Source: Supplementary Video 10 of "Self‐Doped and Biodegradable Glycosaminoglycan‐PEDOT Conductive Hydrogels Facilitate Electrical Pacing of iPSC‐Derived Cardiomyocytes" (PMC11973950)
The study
The authors make hydrogels from heparin or related sugars carrying side chains of the conducting polymer PEDOT, seed human iPSC-derived cardiomyocytes on them, and record calcium with and without electrical stimulation.

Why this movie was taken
It is the baseline recording, with no electrical stimulation, for one gel and electrode layout. The gel is HepK-PEDOT ION: heparin-PEDOT with sulfates re-protonated on an ion exchange column, then neutralized before cell use. Cells form a monolayer on the gel in a 5 mm PDMS well; in the horizontal layout both platinum wires lie within the gel, 3 mm apart. The cells (GCaMP WTC-11 line) carry a green calcium reporter, brighter when calcium rises. Single panel, widefield fluorescence, in Tyrode buffer at 37 °C. The methods give 60 s recordings; frame interval and scale are not stated, and no clock or scale bar is visible in the frames seen. Many frames in the file are repeats.

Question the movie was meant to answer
What calcium activity, if any, does the monolayer show without stimulation, and how is it distributed over the field and over time?

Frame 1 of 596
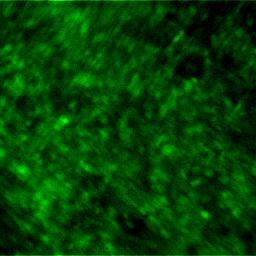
A sheet of human iPSC-derived cardiomyocytes is sitting on a heparin-PEDOT gel with no stimulus applied, so any calcium rise here must start within the cells themselves. In such cells generally, an action potential opens L-type calcium channels, the entering calcium triggers further release from the sarcoplasmic reticulum, and SERCA and the sodium-calcium exchanger then clear it. Immature iPSC cardiomyocytes often pace themselves, and gap junctions pass each depolarization on, so a well-coupled sheet should flash almost as one, while poor coupling would leave patches firing separately. GCaMP reports that cytosolic calcium, which makes this recording the reference for judging later pacing through the gel.

At this moment the cells cover nearly the whole field with moderate, uneven GCaMP signal. Elongated streaks run in locally shared directions, suggesting neighbouring cells have aligned, and a few dark gaps, the clearest a rounded one, probably mark thin or missing cell cover. Scattered cells and one broader cluster are brighter than their neighbours, but a single frame cannot separate high calcium from more reporter, thicker layering or rounded, stressed cells. Nor can it say whether the sheet is resting or partway through a transient; that needs a change over time.

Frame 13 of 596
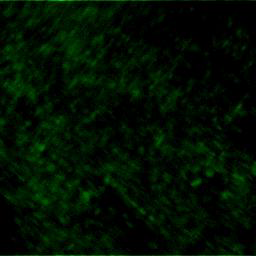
The sheet is coming down from a shared calcium transient, so the opening frame caught it with calcium raised, not at rest. GCaMP signal falls across almost the whole field at once, about two thirds of the loss by frame 3, then more slowly to a low level that changes little from about frame 7. That steep-then-flattening decay fits SERCA and the sodium-calcium exchanger removing calcium, with GCaMP's own unbinding probably slowing the apparent tail. With no stimulus, the beat was presumably spontaneous, and the near-simultaneous fall suggests electrical coupling, though the missed upstroke hides its origin and any spread.

The brightest cells and the broad cluster dim strongly, so much of their extra signal was calcium. A pair of small, compact cells loses only as much signal as the glow around it and now stands out, so both members probably sat this beat out.

One small cell in the left half already breaks the shared timing: with the sheet almost relaxed, its calcium rises from frame 7, peaks near 9 and is gone by 13, while its neighbours stay quiet. That is probably release in a poorly coupled cell.

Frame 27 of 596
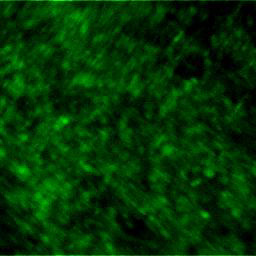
The sheet fires a second calcium transient without any stimulus, supporting spontaneous beating. Calcium stays low through frame 18, then rises across nearly the whole field by frame 20, is highest at about frames 22 to 23 and has fallen well back by now. A fast rise and slower fall fit voltage-triggered release from the sarcoplasmic reticulum followed by pumping out and re-uptake. No travelling front is resolved: different parts of the field reach half height within about a tenth or two of a frame, so excitation probably spreads through gap junctions faster than the recording samples. Whether the pacemaker lies inside this field remains unknown.

Cells share the timing but not the size of the response: some dim at rest become among the brightest, which could reflect local differences in calcium release, reporter level or layering. The rounded gap stays dark at the peak, supporting missing cells or cells without reporter.

The rounder cell of the compact pair fires strongly with this beat, whereas its elongated partner gains no more than the glow around it. The small left-half cell flares again as the sheet rises, peaking near frame 19 and fading by 22 to 23, before its neighbours begin to empty.

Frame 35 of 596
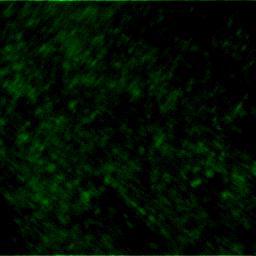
The sheet completes its second relaxation and returns to low resting calcium. GCaMP falls steeply across the whole field through frame 30, then levels off by about frame 31 to 32, repeating the first beat's decay. Re-uptake by SERCA and extrusion by the exchanger therefore seem to recover fully before the next firing, with no sign of a whole-sheet beat yet.

The cells brightest during the beat sink almost into the background, so their signal was mainly a large transient. Others keep theirs: the elongated partner of the compact pair, a cell beside the lower dark area and a thin diagonal strand now stand out, suggesting steady calcium, more reporter or perhaps non-myocytes.

The small left-half cell fires again alone: it brightens around frame 32, is strongest near 34 and then starts to dim, while most neighbours stay quiet. Its flares near 9, 19 and 34 follow no multiple of the sheet's cycle, which suggests a poorly coupled cell with its own irregular rhythm. Nearer the left edge, another cell clears this beat unusually slowly and is still bright at 35, perhaps because its release was prolonged.

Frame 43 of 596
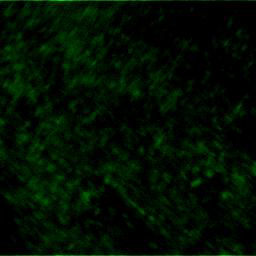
The sheet stays in diastole while the small cell in its left half fires again on its own. That cell's GCaMP signal falls almost to background by frame 37, recovers from about frame 38, is strongest around frames 39 to 40, and has nearly gone by now. Its two latest peaks lie about six frames apart, whereas the shared beat has not returned in the 20 frames since its last peak, so this cell cycles faster than the sheet.

Repetition strengthens the idea of a poorly coupled cell and makes a single stray release less likely. It could be a cardiomyocyte with its own pacemaker, a cell with cycling release from overloaded stores, or an oscillating non-myocyte; calcium alone cannot separate these. Its neighbours do not follow, so any current it supplies is probably too small to excite the surrounding sheet.

Elsewhere, calcium remains low, apart from the slow-clearing cell near the left edge, which keeps fading towards rest. No other cell clearly fires, and the next shared beat has not begun.

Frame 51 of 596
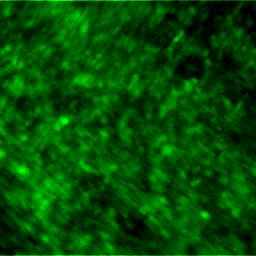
The sheet fires a third unstimulated calcium transient, now making repeated spontaneous beating clear. Calcium stays at rest through frame 43, is high across almost the whole field by frame 46, holds near its peak to about frame 49 and is falling at frame 51. The peak comes 25 frames after the last. Companion recordings of the same frame count, paced at 1 Hz, repeat every 10 frames, so a frame lasts about 0.1 s and this interval about 2.5 s, a slow pace.

Once more the rise shows no clear wavefront, which fits tight coupling or a pacemaker cell outside the field. Some cells keep calcium high for longer: in the left half, a curved cell and a bright elongated one begin to rise almost with the sheet but stay near their peak to about frame 50 while it is already declining. A longer action potential or prolonged release would explain a late fall after a nearly punctual start better than delayed excitation.

The small independent cell flares during this upstroke, peaking near frames 47 to 48 and fading sooner than the sheet. The rounder cell of the compact pair gains little beyond the surrounding glow, so it probably sits this beat out.

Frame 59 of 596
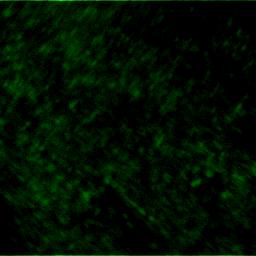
The sheet completes its third relaxation and settles into diastole, with most GCaMP signal lost by frame 54 and little further change from about frame 57. This return to a similar low level suggests that re-uptake and extrusion keep pace with calcium entry at this slow spontaneous rate. The elongated cell of the compact pair, the thin strand and the cell beside the lower dark area stand out again, so their steadier signal is a lasting trait.

The curved cell and bright elongated cell that held their calcium longer also fall close to their neighbours by frame 54. Once started, their decay is about as steep as the sheet's, which weakens slow SERCA re-uptake as the cause and favours a longer action potential or prolonged release.

The independent small cell brightens again around frame 56, is strongest near 57 and is fading now. Its peaks near 34, 40, 48 and 57 lie six to nine frames apart and run through the shared beat without a break, which favours a rhythm of its own over resetting by the sheet.

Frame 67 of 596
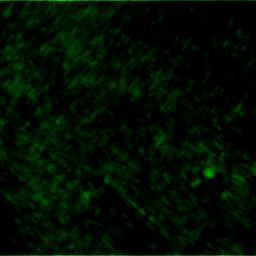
A second cell now releases calcium on its own while the sheet stays in diastole. The rounder cell of the compact pair is quiet through frame 60, bright by frame 62, strongest around frames 63 to 64 and fading by 67, while its elongated partner and the surrounding cells barely change. Its apparent growth is probably widefield glow, not swelling.

This cell fired with the shared beat near frame 22 but not with the one near 48, so that first match may have been coincidence, and its own event does not recruit neighbours. Spontaneous release from loaded sarcoplasmic reticulum would fit, as would its own action potential with too little current through its junctions to excite the larger sheet. Two events about 43 frames, or 4 s, apart cannot yet show a rhythm.

The small independent cell in the left half fades to background and shows no second peak near frame 64, so its cycle has lengthened beyond the earlier six to nine frames and is not regular.

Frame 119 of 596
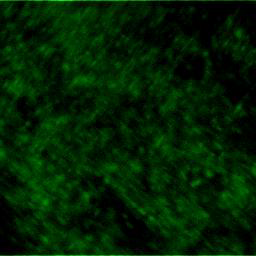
The sheet completes two more spontaneous beats, peaking near frames 73 and 98, and is now starting the next. After the second, calcium falls mostly by 104 and stays low from about 107 to 118. By 119 GCaMP is partly up almost everywhere, with no visible front, which again fits fast spread through gap junctions. About 25 frames, or 2.5 s, separate successive rises, as before.

A third cell in the left half loads with calcium on its own. It brightens from about frame 84, holds a plateau from 88 to 93, still stands out through the shared beat, then fades slowly to about 116. Because it rose some ten frames before the sheet fired, it is not merely a late or slow responder; prolonged store release or a leak of calcium into the cell would fit.

The independent small cell flares near 69, 82, 97 and 111, so its spacing has stretched to about 13 to 15 frames, at shifting phases of the shared beat. The rounder compact cell ignores the beat at 73 but fires fully with the one at 98. Its firings, about 32 to 43 frames apart so far, look like a separate slow rhythm that sometimes coincides with the sheet's.

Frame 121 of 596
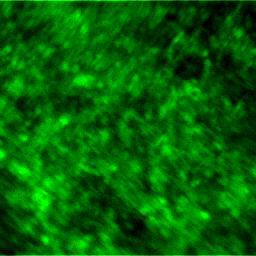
The sheet is in the steep upstroke of its next spontaneous beat, as calcium is released faster than SERCA and the exchanger can remove it. GCaMP signal jumps across almost the whole field between frames 119 and 120, then gains less by 121. That slowing probably means release is tapering while removal catches up, although reporter kinetics could also shape it, and the peak is not yet established. Regions brighten together with no resolvable front, so the origin stays hidden.

Several cells in the lower left, and one beside the lower dark area's far side, gain the most by 121. Relative to their own peaks, however, they rise in step with the sheet, so they probably carry larger transients, more reporter or thicker layering, not a later start. The compact pair gains no more than the glow around it and is lost among brighter neighbours, so neither member appears to be firing now.

One cell below the rounded gap shows a bright rim around a dark centre, probably cytosolic GCaMP surrounding a nucleus.

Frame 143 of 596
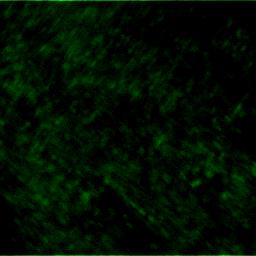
The sheet passes through the broad top of its beat and relaxes into diastole: GCaMP stays high through frame 125, most of it is gone by 128, and only a small decline follows to about 136. A few left-half cells, including a bright elongated one, hold signal at 125 while neighbours begin to fade, yet fall soon after. This again suggests a longer action potential or prolonged release, with clearance itself near normal.

The rounder cell of the compact pair sits the beat out, then fires alone: its calcium rises from about 127, peaks near 130, remains high at 132 and has faded by 136. This follows the shared peak sooner than its earlier solo event, so a fixed beat-locked delay looks unlikely, and it comes about 34 frames after its last firing, close to its own recent spacing.

The independent small cell in the left half flares almost simultaneously, bright from 128 and strongest near 129 to 130. It lies far from the rounder cell and the tissue between stays quiet, so the match is probably chance. At 143 calcium may be edging up, consistent with the next beat being due, but not yet a definite upstroke.

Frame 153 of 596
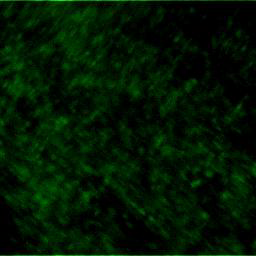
The sheet completes another full spontaneous calcium cycle. Calcium is still near rest at frame 143, so the slight rise suspected there was at most the foot of the upstroke. By 145 it is high across the field; it peaks around 146 to 147, falls steeply from 149 to 150 and is nearly back to rest at 153. The rise comes about 24.5 frames after the last one, against about 25 for the first intervals, which points to one steady pacemaker driving the sheet. In other iPSC-cardiomyocyte sheets, excitation travels at roughly 9 to 11 cm/s and so crosses a millimetre in about 10 ms [PMC7844414], well within one frame here.

The bright elongated cell in the left half again empties late, staying conspicuous at 150 to 151 while its surroundings fade, then sinking by 153. Its recurring late fall suggests a stable local property, such as a longer action potential or prolonged release.

The small independent cell flares during this upstroke, near 147. The rounder compact cell shows no solo release by 153, although last time it was bright soon after the beat, so that event does not follow every beat.

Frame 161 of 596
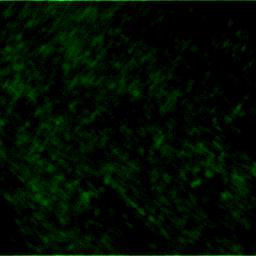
The sheet finishes clearing its latest calcium transient and stays in diastole. The last excess GCaMP signal, mostly in the left half and in the cell below the rounded gap, is largely gone by frame 156, with little change after that. This slow tail probably combines final SERCA re-uptake and exchanger extrusion with calcium leaving the reporter.

Against that quiet background, the small independent cell in the left half fires again: starting at 156, bright at 157 to 159 and fading at 160 to 161. Its neighbours do not follow. This flare comes about 11 frames after the shared peak, as some earlier ones did, but also about 11 after the cell's own firing with that beat. Across the beats so far, its flares have fallen both in diastole and during shared transients, with gaps from 6 to 19 frames. That argues against triggering or resetting by the sheet and favours a pacemaker or store cycle of its own, with too little coupling to be entrained.

The rounder compact cell again shows no clear solo release.

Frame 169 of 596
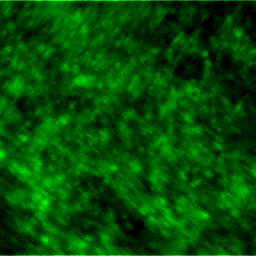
The sheet ends diastole and launches another spontaneous calcium transient. GCaMP stays low through frame 167, is slightly raised over most of the field by 168, then climbs steeply by 169, so the upstroke begins about 24.5 frames after the last. This steady interval further supports a single pacemaker, presumably with calcium entry triggering sarcoplasmic reticulum release almost together through the coupled cells. The compact pair gains only what the glow around it adds, so it is not firing so far.

Just before this beat, the independent small cell in the left half fires again, bright at 166 and still high at 168. By 169 it is dimming among brightening neighbours, so it is relaxing as they rise. The sheet shows no rise centred on that cell, which argues against it being the trigger. This flare comes about nine frames after its last, and the two straddle no shared beat, which again fits an irregular rhythm of its own.

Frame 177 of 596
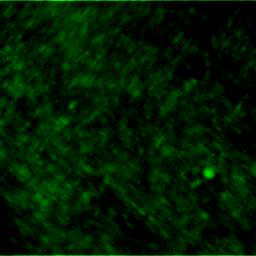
The sheet carries its beat through a rounded peak and then clears calcium quickly. GCaMP rises further to about frames 170 to 172, eases through 174, then drops steeply across the field by 176, the step where re-uptake and extrusion clearly outrun release.

The rounder cell of the compact pair does the opposite. It gains nothing of its own through the shared peak, brightens from 175 to 176 as its neighbours empty, and is brighter still at 177, while its elongated partner shows no release. This resembles its behaviour after the beat near frame 122: no participation, then its own release a few frames later. Delayed excitation through weak coupling could explain that, but the cell skipped the beat in between altogether, and its full-sized firings near 22, 64, 97, 130 and now fall at varied phases of the shared cycle. An irregular rhythm of its own, once every 3 to 5 s, is the simpler reading.

The independent small cell in the left half flares too, rising from 175 to a peak near 177, ten frames after its last firing, while the sheet around it is falling.

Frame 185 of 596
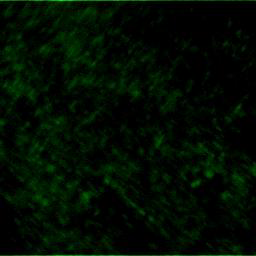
The sheet finishes emptying its cytosolic calcium and settles into diastole: GCaMP loses most of its remaining excess by frame 180 and changes little afterwards. The next shared upstroke, expected near frame 193, has not begun.

The rounder cell of the compact pair clears its own load on its own schedule. It is strongest at 177 to 178, fades from 180 and is close to its partner's steady level by 184 to 185. Calcium thus falls over several frames, as in the sheet, suggesting working re-uptake and extrusion in a cell that fires out of step, rather than one overloaded or dying. Its neighbours do not follow, perhaps because they are refractory or weakly coupled.

The small independent cell stands out through 178, dims only partly by 179, then brightens again to a second peak near 182 and is fading by 184. Its last two flares are only about five frames apart, the shortest gap yet, so it can fire again before it has fully cleared its calcium. No shared beat lies between them, so this quickening must come from the cell itself or from inputs the recording does not show.

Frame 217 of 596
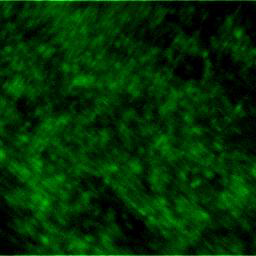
The sheet completes another spontaneous beat and begins the next, still held to a slow, steady pace. Calcium is well up at frame 193 and again at 217, about 24 frames apart, with nearly the same distribution across cells, so excitation is probably spreading by a similar route each time. Between these rises, GCaMP is highest near 196, mostly lost by 202 and low from 205 to 214, returning close to the previous resting level. Removal therefore still balances entry, with no visible calcium build-up. The bright elongated cell in the left half again empties late, standing out at 199.

The small independent cell there flares near 189, 195, 202, 208 and 213, while its neighbours stay low in diastole. It now cycles every five to seven frames, about 0.6 s, against 9 to 19 frames before frame 177, and it keeps this pace straight through the shared beat. That favours an intrinsic pacemaker or store oscillator that has sped up, and argues against resetting by the sheet.

The rounder compact cell shows no release of its own here, so it does not answer every beat.

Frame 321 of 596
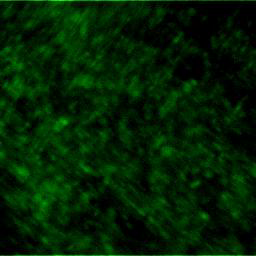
The sheet keeps its slow spontaneous beat without a miss: shared transients peak near 220, 244, 268, 292 and 316, about 24 frames or 2.4 s apart. Between the last two, GCaMP is near rest from about 303 to 312, high across the field at 315 and 318, then falls steeply by 321, so calcium release and removal remain balanced. The curved cell and bright elongated cell in the left half still hold signal at 318 and linger at 321, making their late fall a lasting local trait.

The rounder compact cell fires twice, near 237 and 301, and sits out the beats between. The first begins several frames before the sheet's upstroke and the second after a shared beat, so delayed excitation by the sheet cannot explain both; its own slow, irregular rhythm can.

The small independent cell flares every six to nine frames throughout, including during shared transients, now almost four times as often as the sheet beats. Two other left-half cells hold raised calcium through diastole around frames 253 to 260. One has been slow to clear the beat at 244, the other brightens afresh, and neither recruits its neighbours.

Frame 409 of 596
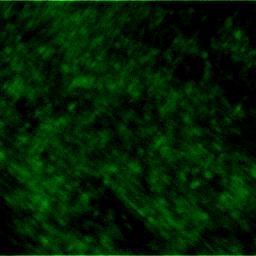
The sheet keeps beating without a miss and starts another transient, with its slow rhythm preserved. GCaMP is beginning to rise at frame 385, high at 388, mostly lost by 394, at rest from about 397 to 406 and rising again at 409. Successive rises are now about 24.0 frames apart, against 24.5 near frame 119, so the pacemaker is steady but slightly quicker, with calcium removal still balancing entry.

Comparing this upstroke with the decline at 321 exposes timing differences at moderate calcium levels. The left-half cells that empty late, bright during that decline, barely stand out now, while patches near the right edge and a cell above the lower dark area are relatively brighter. Those patches both rise and clear a little early, by about 0.1 to 0.3 frame, but this does not locate the pacemaker.

The small independent cell flares every five to eight frames until about 389, then slows, with peaks near 399 and 409; the last falls on this upstroke, probably by coincidence. The rounder compact cell fires alone near 345, as one beat is fading, and near 380, just before another begins, again with no fixed place in the sheet's cycle.

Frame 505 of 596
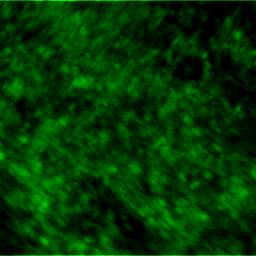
The sheet keeps its slow spontaneous rhythm with little sign of fatigue: GCaMP is rising at frame 481, high at 484, mostly lost by 490, at rest from about 493 to 502 and well up again at 505. Rises are now about 23.8 frames apart, so the pacemaker's period has slipped just under 24 frames. The return to low calcium suggests removal still balances entry.

The rounder compact cell fires near 422 in diastole, near 461 during a shared beat and near 493 in diastole again, while its neighbours stay quiet in the diastolic events. It is quiet at 490, intensely bright at 493 and fading through 499. Gaps of about 32 to 42 frames at varied phases of the shared cycle fit a store or pacemaker rhythm of its own better than weak coupling with a variable delay.

The small independent cell has slowed to one flare every 7 to 16 frames and peaks near 488, 495 and 504. Another cell near the left edge loads with calcium on its own from about 474 and stands out at 481 as the sheet rises, yet hardly does so at 505, so a third loosely coupled cell can release before the shared beat.

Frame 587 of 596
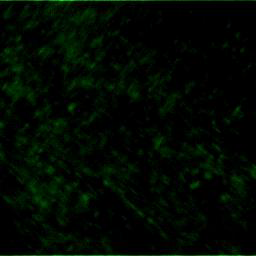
The sheet completes further unstimulated beats, near 508, 531, 555 and 579, and returns to diastole. Calcium is still low at frame 575, high across nearly the whole field at 578 and 581, mostly cleared by 584 and near rest at 587. Rises come about 23.7 frames apart, supporting a steady pacemaker at roughly 25 beats per minute, with removal still matching entry.

Before the last beat, the rounder compact cell is quiet at 563 and 566, bright at 569 and nearly spent by 575, while its neighbours stay low. It then adds nothing of its own to the shared transient, perhaps because it is partly refractory or poorly coupled. This release comes 14 frames after the preceding shared peak, too late for simple delayed excitation, and about 40 frames after the cell's previous firing near 528, which was under way as the sheet rose. An irregular pacemaker or store rhythm of its own looks likeliest.

The small independent cell flares near 551, 559, 567, 574 and 587, again without recruiting neighbours and without a fixed interval. Another left-half cell clears the beat near 531 slowly, with calcium still raised about ten frames later.

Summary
The iPSC-cardiomyocyte sheet beats spontaneously as one coupled tissue. The movie opens with calcium raised, falling by about frame 7; 24 further shared transients follow, peaking from frame 23 to frame 579 without a missed beat anywhere in the field average. Calcium rises within two or three frames, stays high for about four to six, then falls steeply to low diastolic levels. This fits a pacemaker depolarization spreading through gap junctions, L-type entry triggering sarcoplasmic reticulum release, then SERCA and exchanger removal. These mechanisms come from other work; GCaMP shows only their calcium result. There is no diastolic build-up, so removal balances entry. Transient height drops by about 10% and resting signal by about half; a compact cell that does not respond to the beat dims as well, so bleaching or focus is a likelier cause than failing calcium release. The interval shortens smoothly from about 25 to 23.7 frames. Against this rhythm, at least two small cells, the independent left-half cell and the rounder compact cell, fire on schedules of their own without visibly recruiting neighbours, and several others release or hold calcium outside the beat now and then.

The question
The movie answers this clearly for shared activity and only partly for its origin. Without stimulation, the monolayer produces regular, whole-field transients about every 24 frames. Companion recordings of the same frame count, paced at 1 Hz, repeat every 10 frames, so a frame lasts about 0.1 s and the rate is 24 to 25 per minute. Frames 18–35, 43–59 and 143–161 show complete cycles. All regions rise together to within about 0.02 s, though response size varies and some left-half cells empty late (48–51, 150, 318). Isolated releases occur at frames 32–40 and 62–64, for example. At 0.1 s per frame, neither a wavefront nor the pacemaker is resolved. One unstimulated recording cannot show whether the gel affects the rhythm.

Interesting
First, two small cells keep their own time. The left-half cell flares about 60 times, every 6 to 19 frames at first, every 5 to 9 between about frames 177 and 389, then more slowly again. The rounder compact cell fires at nearly full size about every 32 to 64 frames (near 22, 64, 97, 130, 178, 237, 301, 345, 380, 422, 461, 493, 528, 569 and once more as the movie ends). Neither shows a preferred phase of the shared beat, so I am confident that the left-half cell is not entrained and fairly confident for the rounder one, with far fewer events. I am not confident of cell type or cause: poorly coupled pacing myocytes, store oscillators or non-myocytes all fit. Fast voltage and calcium imaging, then troponin and connexin-43 staining of the same cells, would help; ryanodine would test store release. A third cell, in the left half, holds calcium high from about frame 84 to 116, starting before a shared beat.

Second, the curved and bright elongated left-half cells have longer transients. Averaged over all beats they start only 0.01 to 0.03 s late but fall about 0.08 s late, then decay about as steeply as the sheet. I am fairly confident of this, although the elongated cell reaches the display limit at its peak. A longer action potential or prolonged release fits better than delayed excitation or slow SERCA; a voltage dye would separate the first two.

Third, the rhythm gradually speeds up by about 6%, mostly early on, while the transient shortens by about 5%. I am confident of the change in frames. Warming, recovery after handling or pacemaker drift could cause it. Longer recordings with temperature logging would test this, with HCN block by ivabradine testing one pacemaker current.

